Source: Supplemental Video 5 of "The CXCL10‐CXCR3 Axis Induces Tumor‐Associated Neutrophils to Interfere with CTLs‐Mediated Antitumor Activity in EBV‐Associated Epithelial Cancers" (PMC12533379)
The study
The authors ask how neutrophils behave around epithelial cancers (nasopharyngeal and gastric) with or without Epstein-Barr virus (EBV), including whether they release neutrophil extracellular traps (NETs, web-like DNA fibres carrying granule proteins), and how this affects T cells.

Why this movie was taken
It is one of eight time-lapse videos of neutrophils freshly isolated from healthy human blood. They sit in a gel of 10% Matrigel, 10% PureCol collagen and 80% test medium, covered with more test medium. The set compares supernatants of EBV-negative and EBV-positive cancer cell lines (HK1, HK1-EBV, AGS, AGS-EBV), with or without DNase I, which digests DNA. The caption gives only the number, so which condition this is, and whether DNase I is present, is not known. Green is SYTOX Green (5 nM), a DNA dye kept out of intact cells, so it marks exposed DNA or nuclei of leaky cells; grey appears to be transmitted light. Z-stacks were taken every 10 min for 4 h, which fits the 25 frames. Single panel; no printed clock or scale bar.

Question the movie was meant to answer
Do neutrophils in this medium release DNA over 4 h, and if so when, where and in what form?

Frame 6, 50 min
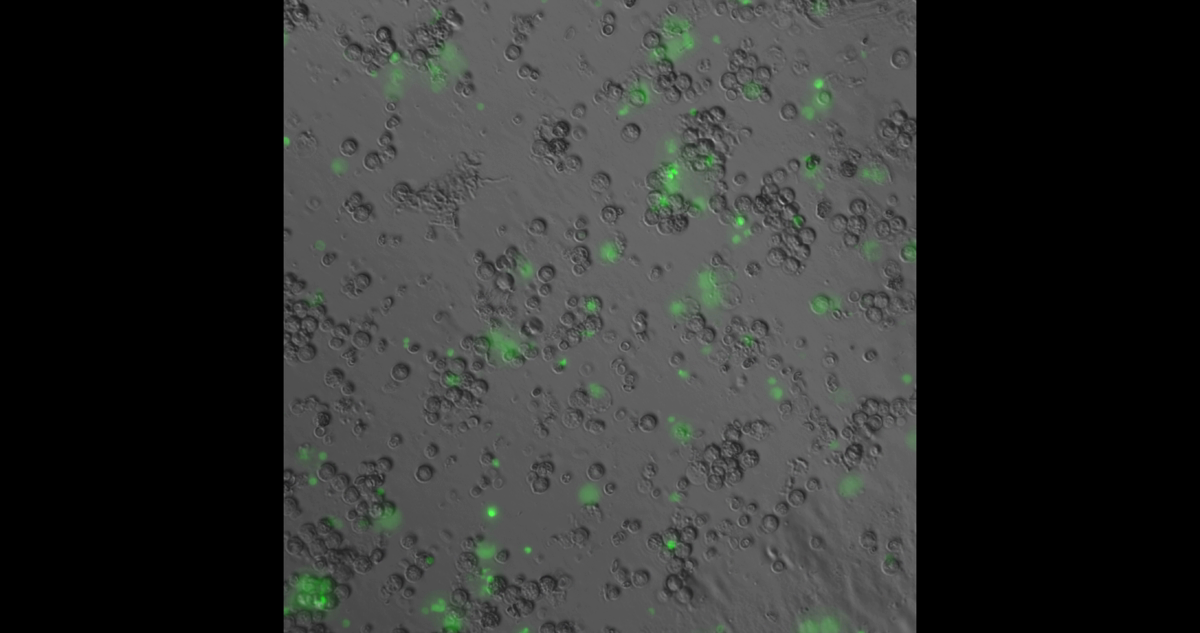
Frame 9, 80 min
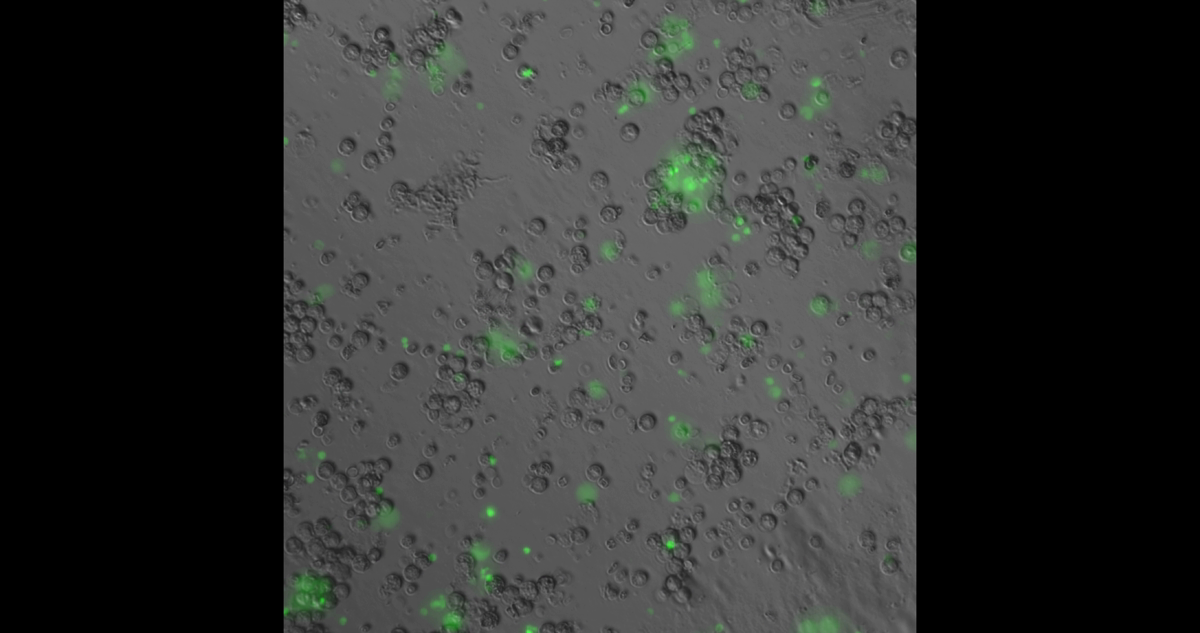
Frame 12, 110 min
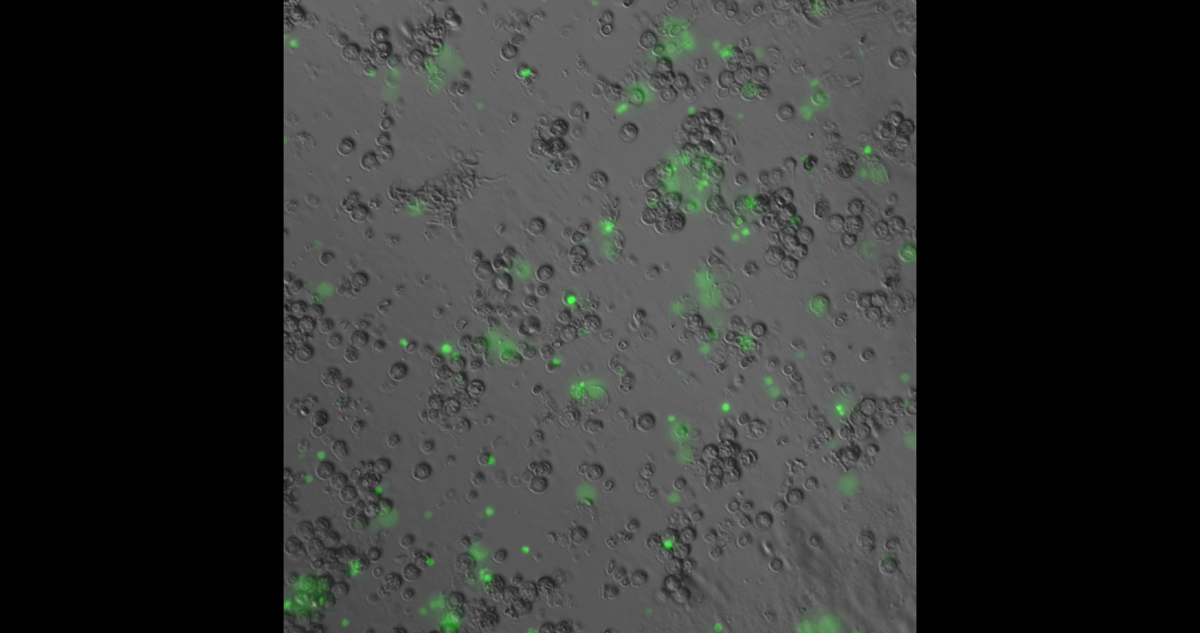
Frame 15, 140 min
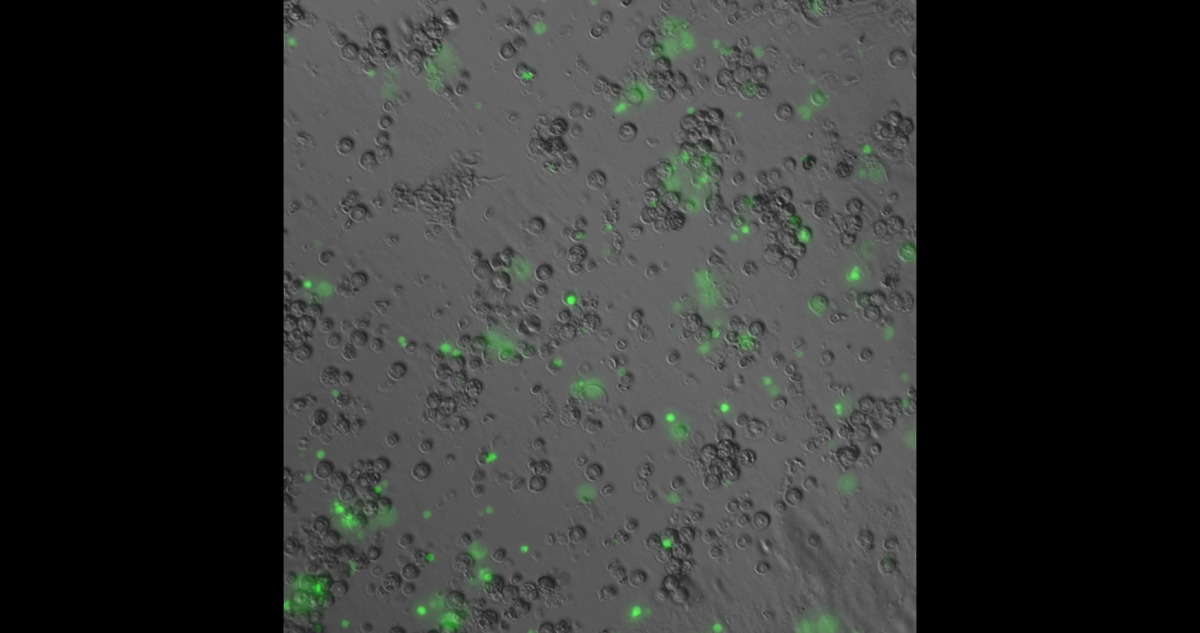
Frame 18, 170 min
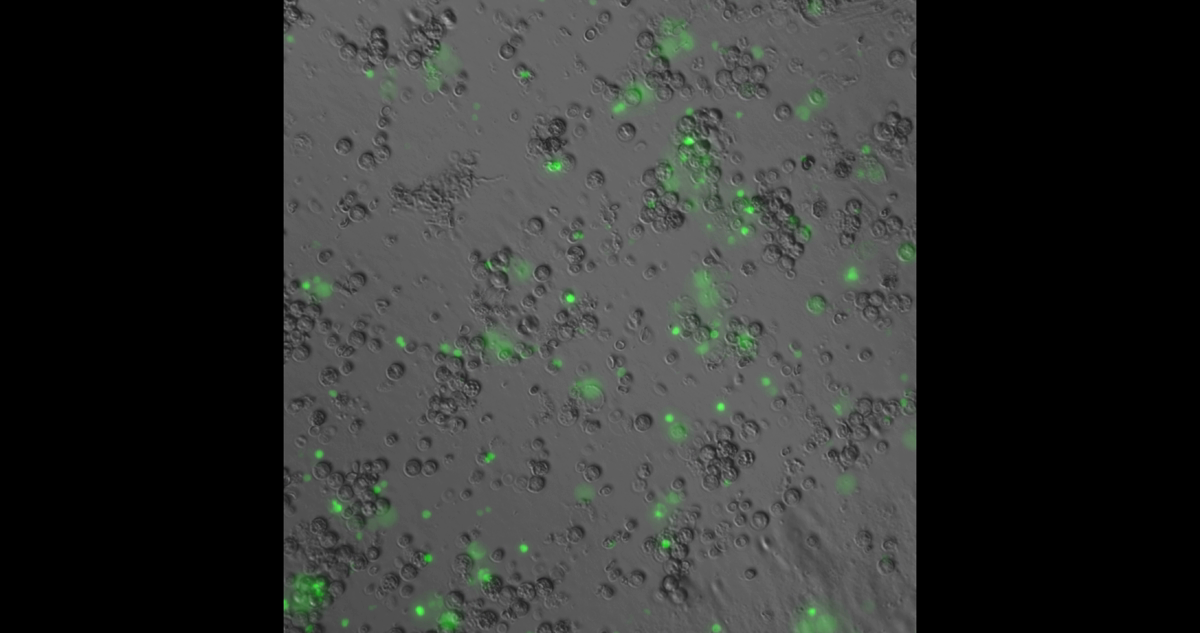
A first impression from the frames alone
Several rim neutrophils turn granular together as DNA fills the gap, after two earlier local deaths. Seen: one compact nucleus is stained from the start, a hazy patch joins by 30 min, and a lumpy positive cell by 40 min. Between 60 and 70 min haze and many spots fill the gap, and the smooth cells on its upper rim become granular. The haze fades over about 2 h. Elsewhere cells mostly die singly, so near-synchronous failure after two seed deaths in contact with them is unusual. Inference: oxidants, proteases, histones or DNA from the first deaths may have pushed the neighbours past a shared threshold. One large chromatin spill wetting intact neighbours could look similar, as could collapse of out-of-plane cells into the gap. The cluster is the best candidate here for contact-spread lysis, but no strands are resolved and NETs are unproven.

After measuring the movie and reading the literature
DNA burst in a clump, spread unproven
In one clump of human neutrophils (1 event), DNA floods a gap between 60 and 80 minutes and then disperses; two or three new stained bodies appear, but 3 of 5 checked positions on the roughened rim are no brighter than the surrounding haze, so the film shows a local burst and does not show death spreading from cell to cell.

Untested first: no z-stack, membrane marker, NET marker or blockade is available, so cause and NET identity cannot be tested, and this is one event in one clump.

The burst is real. Green signal in the gap rises about 70% between 60 and 80 minutes and is back at its earlier level by 120, while other hazes hold steady and nothing suggests a focus or drift step. It is the largest local gain in the movie.

The claim that several rim neutrophils failed together is only partly borne out. Three new bodies are called, two at 70 minutes and one at 80. The brightest sits in the gap without a cell outline and fades in about 30 minutes; another appears as a patch 18 pixels away vanishes, so it may be the same chromatin displaced. The rim does roughen, most strongly at the time of the burst. Yet of five rim positions checked, two carry bodies and three are no brighter than the haze. An automatic search gave only two rough sites, one unstained and one beside a body stained from the start. One unstained site brightens by 160 minutes. The clump also held at least four stained bodies at the outset, not one.

Does death spread? In 65 onsets across this field, same-frame neighbours are not in excess (1 pair against 1.5 by chance, p=0.80), while the ±1-frame score leans upward (8 against 4.7, p=0.09). The power check matters: the same-frame test sees a single trio in only 7% of trials, but two trios or a group of six every time. Common spread is unlikely here; one small spread event is not excluded.

Evidence against my reading: the DNA gain is bigger than at any single strong onset, and Videos 8, 3 and 1 show uncorrected clustering of onsets at some scales, weakened in Video 8 by clearing background. For it: in Video 8 single bodies light up beside stained cells, flood the area and fade within one to three frames. Large gains that lose half within an hour also occur in Videos 6 and 7, though those were not inspected cell by cell.

The source paper describes NETs exploding and reports no spread; Figure 3 was opened, but the Figure S3 image could not be displayed. Neighbour-restricted secondary NETosis is already published with controls (PMC10980821). I therefore favour release by one to three cells in an already damaged clump (about 65%), with contact spread possible (about 18%) and of a known kind if real.

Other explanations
1) Spread from earlier deaths to neighbours (about 18%). For: the points listed against above; secondary NETosis is known. Against: 3 of 5 rim positions at haze level; one onset may be a displaced patch; same-frame onset pairs are not in excess (40 px: 1 vs 1.5, p=0.80; within 6 frames 19 vs 16.3, p=0.22; 65 onsets). Limit, important: the same-frame test detects a single added trio in only 7% of 60 trials, though two trios or one six are found in 100%. It excludes common spread, not one small event. The ±1-frame test is close to threshold already, so it is uninformative either way.
2) Stained material moving into the plane (about 12%). For: a patch vanishes as a body appears; gap body lacks an outline; z-stack not available. Against: mean flow about 1 px; total signal rises 70%.
3) Bleaching, focus or display artefact (about 2%): control hazes steady.
4) Other, including neighbour damage by mechanical disruption (about 3%): untested.

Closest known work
Nearest: PMC10980821 (opened by passages): NETotic neutrophils trigger secondary NETosis in nearby naive cells, density dependent, via DNA and proteins, confined to the plaque periphery. Same idea as the reader's inference; it has controls and perturbations, this movie has one uncontrolled event. Left as new, if true: only the 10-20 min timing and roughened rim positions at haze level. PMC8298094 (passages): pioneer neutrophils release chromatin in zebrafish swarms; concerns swarm initiation. PMC7366688 (passages): extracellular histones rapidly kill neutrophils; a possible mediator, not measured here. PMC7184738 and PMC5529471 (abstracts only): NET release in swarms; live imaging of NET release.

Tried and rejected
Drift, focus, bleaching and bulk movement (mean flow about 1 px) do not explain the gain. A first clustering test on 170 raw detections gave a ±1-frame excess within 60 px (76 vs 33 pairs), largely from counting the same bodies twice; after removing repeats p=0.11. Cleaned tests in other movies went partly against my reading: Video 8 (105 onsets) shows an excess at several scales (within 60 px same frame 25 vs 13.3, p=0.004), and Videos 3 and 1 at some scales (Video 3, 34 onsets, 40 px ±3 frames 10 vs 4.7, p=0.007; Video 1, 28 onsets, 60 px ±6 frames 10 vs 5.2, p=0.009); Video 7 (166 onsets) only at 40 px same frame, 21 vs 12.6, p=0.017; Video 6 (30 onsets) none. Uncorrected for many tests; in Video 8, 32 of 105 onsets fall in frames 3-4 as background clears. Decisive tests not possible here: z-depth, faster imaging, a membrane or NET marker, blockade.

